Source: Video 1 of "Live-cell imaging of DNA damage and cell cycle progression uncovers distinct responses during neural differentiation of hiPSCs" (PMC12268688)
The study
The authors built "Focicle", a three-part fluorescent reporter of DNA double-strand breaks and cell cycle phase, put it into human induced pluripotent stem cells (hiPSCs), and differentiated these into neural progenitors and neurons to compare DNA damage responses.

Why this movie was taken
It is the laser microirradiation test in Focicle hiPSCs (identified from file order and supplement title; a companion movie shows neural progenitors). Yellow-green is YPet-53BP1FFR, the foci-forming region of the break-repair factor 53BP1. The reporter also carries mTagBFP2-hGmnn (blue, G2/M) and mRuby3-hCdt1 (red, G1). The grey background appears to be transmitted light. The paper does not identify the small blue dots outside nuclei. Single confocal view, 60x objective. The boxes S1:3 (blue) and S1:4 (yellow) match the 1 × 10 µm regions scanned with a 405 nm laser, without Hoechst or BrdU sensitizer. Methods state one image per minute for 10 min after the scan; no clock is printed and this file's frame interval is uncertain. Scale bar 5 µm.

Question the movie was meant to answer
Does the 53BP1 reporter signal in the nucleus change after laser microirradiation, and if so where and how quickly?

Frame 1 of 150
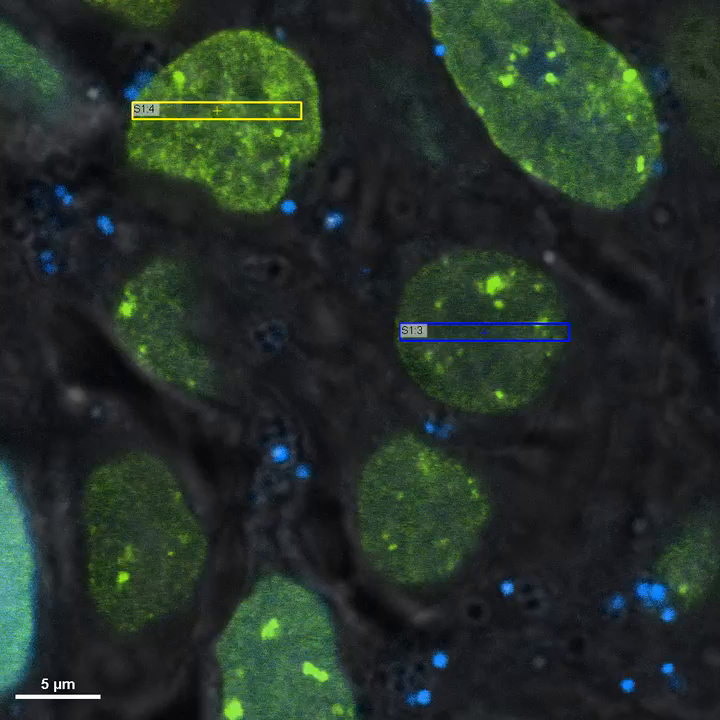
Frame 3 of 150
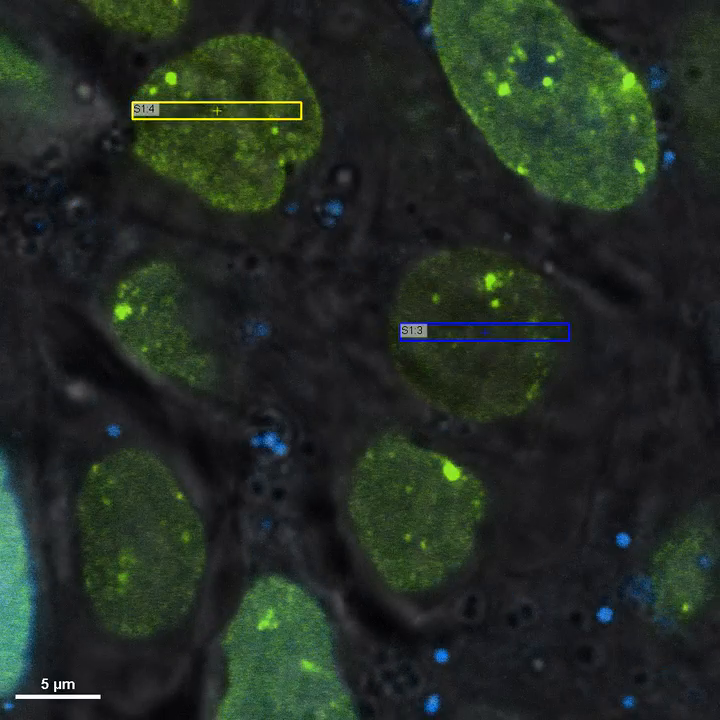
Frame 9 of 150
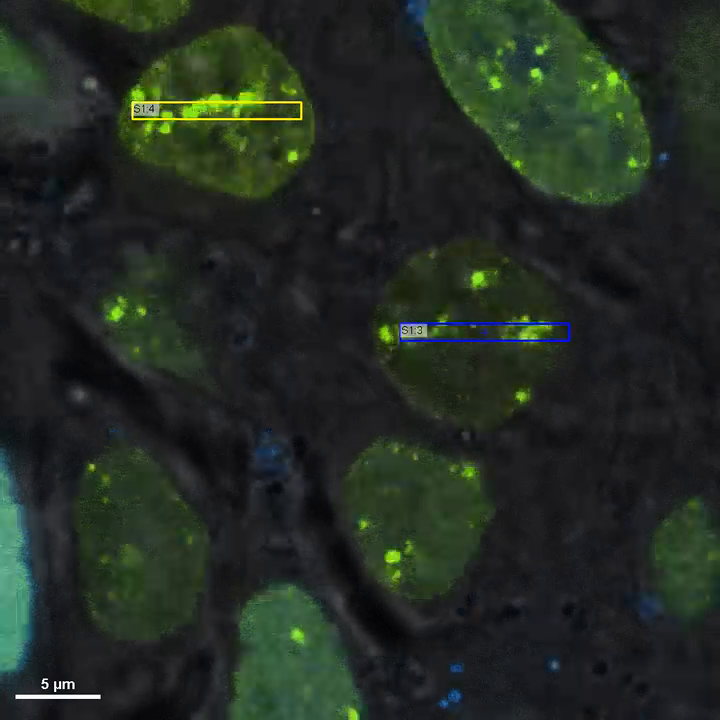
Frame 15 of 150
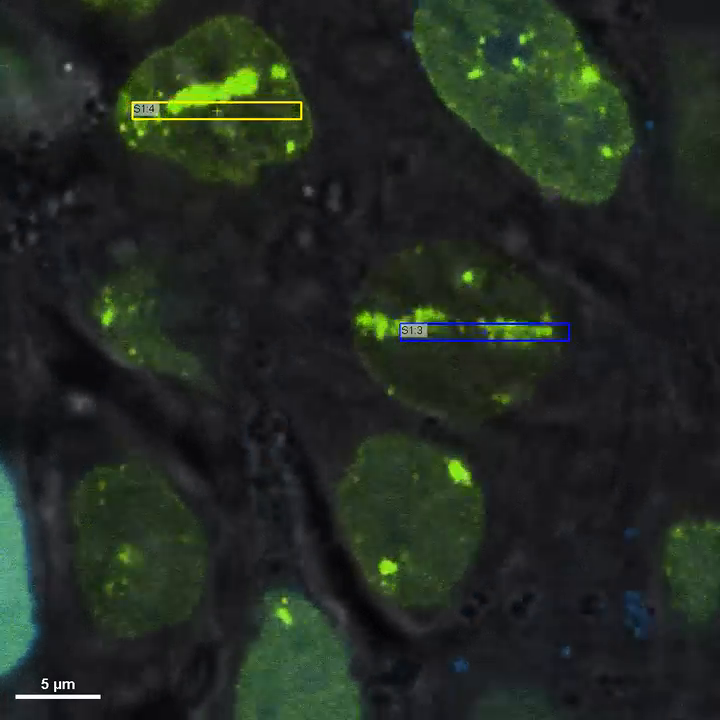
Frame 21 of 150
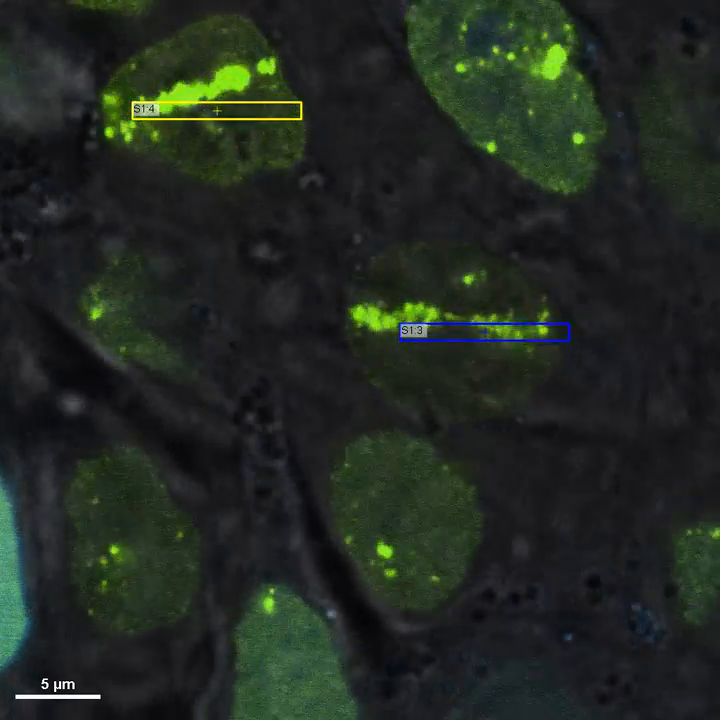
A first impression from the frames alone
The unidentified cytoplasmic dots bleach quickly across the field and may be retinyl-ester lipid bodies of pluripotent cells. Seen: many round extranuclear dots in the geminin channel at frame 1 are fewer at frame 3 and nearly gone by frames 9-13, including dots far from either scan region. The geminin signal of the left-edge nucleus stays strong over the same images. Near the S1:4 nucleus, a dot at frames 1-3 lies on a transmitted-light granule, and similar granules without signal are present afterwards. Faint dots return briefly late at the edges, as fresh granules would. Inference: the dot signal is less photostable than mTagBFP2, so it is probably an endogenous fluorophore. Established: primed human pluripotent stem cells contain fluorescent lipid bodies that store retinyl esters, excited by violet or near-UV light. If the dots are these bodies, the movie carries an unplanned pluripotency marker and a source of false geminin-channel signal. Lysosomal autofluorescence or aggregated reporter is also possible.

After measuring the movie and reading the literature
Blue cytoplasmic specks bleach fast; identity unproven
In one movie, about two dozen round, one-micrometre blue specks in the cytoplasm lose their glow within about seven images while similar granules remain visible and the nuclear blue reporter dims far less, which points to light-bleached natural fluorescence, but nothing here shows that they contain vitamin A or mark stem cells.

What could not be tested comes first. No unilluminated control, parental cells, lipid or lysosome stain, or spectrum exists here, so the cause of the loss is inferred and the identity of the specks is open. All counts come from one field of one movie.

Cells begin with about two dozen round blue specks in the cytoplasm, 0.8-1.0 um across where six were sized. The file repeats each image about three times, so frames 1-13 are only five images. Summed blue signal falls 99% by frame 18, the seventh image, with a half-life near one image. Three nuclei carrying geminin reporter lose 14, 31 and 44%. The first reader's observation holds, although "stays strong" describes the mildest nucleus.

Do specks bleach or leave? Dark granules in transmitted light stay at 20-40 per image while blue disappears. One group of two or three specks fades nearly in place. After frame 27, 31 of 32 blue detections lie within 45 px of the border, in 21% of the area, against 21 of 76 early on. This is what granules arriving from outside the scanned field would give; detections recur in successive images and are not independent.

Some measurements go the other way. One-step losses range from 30% to 99% by region, and the right-hand cluster brightens twice. Most specks lost over half their signal in the first step and were not followed singly. Movement therefore adds to the loss, and bleaching as the main cause is put at 80%.

The damage scan lies between images 1 and 2: YPet drops about 35% in both scanned nuclei and 0-2% in four unscanned ones. Speck loss in that step does not depend on distance from the scan boxes (n=27, rho 0.10). Repeated 405 nm imaging is the likelier cause.

Shape and clustering suggest lipid droplets. Retinyl-ester droplets fluoresce under UV or violet light, and vitamin A workers limit exposure to a second, so the behaviour fits; lysosomal, NADH-rich or reporter-containing granules do too. Nothing tests pluripotency: the companion movie has no usable blue channel, and this file's cell type rests on file order, with tracks that look more like the progenitor panel of Fig. 6A.

The paper does not mention the specks in the passages, Figs 2, 3 and 6, or the supplement. This is a modest new case of a known kind. Practically, blue should be scored inside nuclei only.

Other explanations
1. Lysosomal, NADH/flavin or medium-derived autofluorescence (~30%). For: perinuclear granule clusters. Against: no yellow component (median dot colour R 0, G 0.50, B 1.0), but the display is pseudocoloured, so not excluded.
2. mTagBFP2-geminin fragments in lysosomes or aggregates (~10-15%). Against: bleaches faster than nuclear mTagBFP2, though its environment may differ.
3. Movement out of plane or focus drift as the main cause (~12%). For: uneven regional loss and two brightening steps; nuclei move. Against: fading in place in one group, persistent granules, border-only return.
4. Stray light from the damage scan only (~5%). For: scan fell between images 1 and 2, the largest loss. Against: no distance dependence, n=27, and continued decay.
5. Display or compression artefact (<3%). Against: stable grey background and decay already clear in the sharp frames 1-6; compression may hide dim dots from frame 9.
(1 and 2 compete over identity, 3-5 over the cause of loss.)

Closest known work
Nearest opened: PMC8327380 (passages), retinyl-ester lipid droplets are UV-autofluorescent, imaged with a 405 nm laser in 3D-SIM; it has lipid stain and LRAT/retinol controls in stellate, CHO and yeast cells, which this movie lacks.
PMC11267759 (passages): vitamin A signal in stem-cell-derived stellate cells, also by 405 nm with 450/50 in flow cytometry (called suboptimal); microscopy images taken within 1 s to limit bleaching. Same filter and bleaching; different cells, with chemical assay.
PMC3174979 (passage): sorting by vitamin A autofluorescence. PMC8097318 (passages): Raman imaging of retinoids; notes NADH and FAD autofluorescence. PMC9256688 (passages): lipid droplets in mouse pluripotent cells; no retinoid passage found.
From memory, not found and not opened: a 2014 Stem Cell Reports paper (Muthusamy and colleagues) on retinyl-ester lipid-body fluorescence in human pluripotent cells; if as recalled, the marker idea is already published.
Left as new: only that such specks intrude into the geminin channel of this reporter and vanish within about seven images.

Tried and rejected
Distance of dots from scan boxes as predictor of loss: none. Companion movie as progenitor control: uninformative because of display. First border test printed nothing; rerun with a lighter background filter. A nominal binomial p for the border test is withdrawn, as spots recur in successive images. Two guessed PMC ids for the 2014 paper were not in the collection. Spectral identification from pseudocolour: not possible.

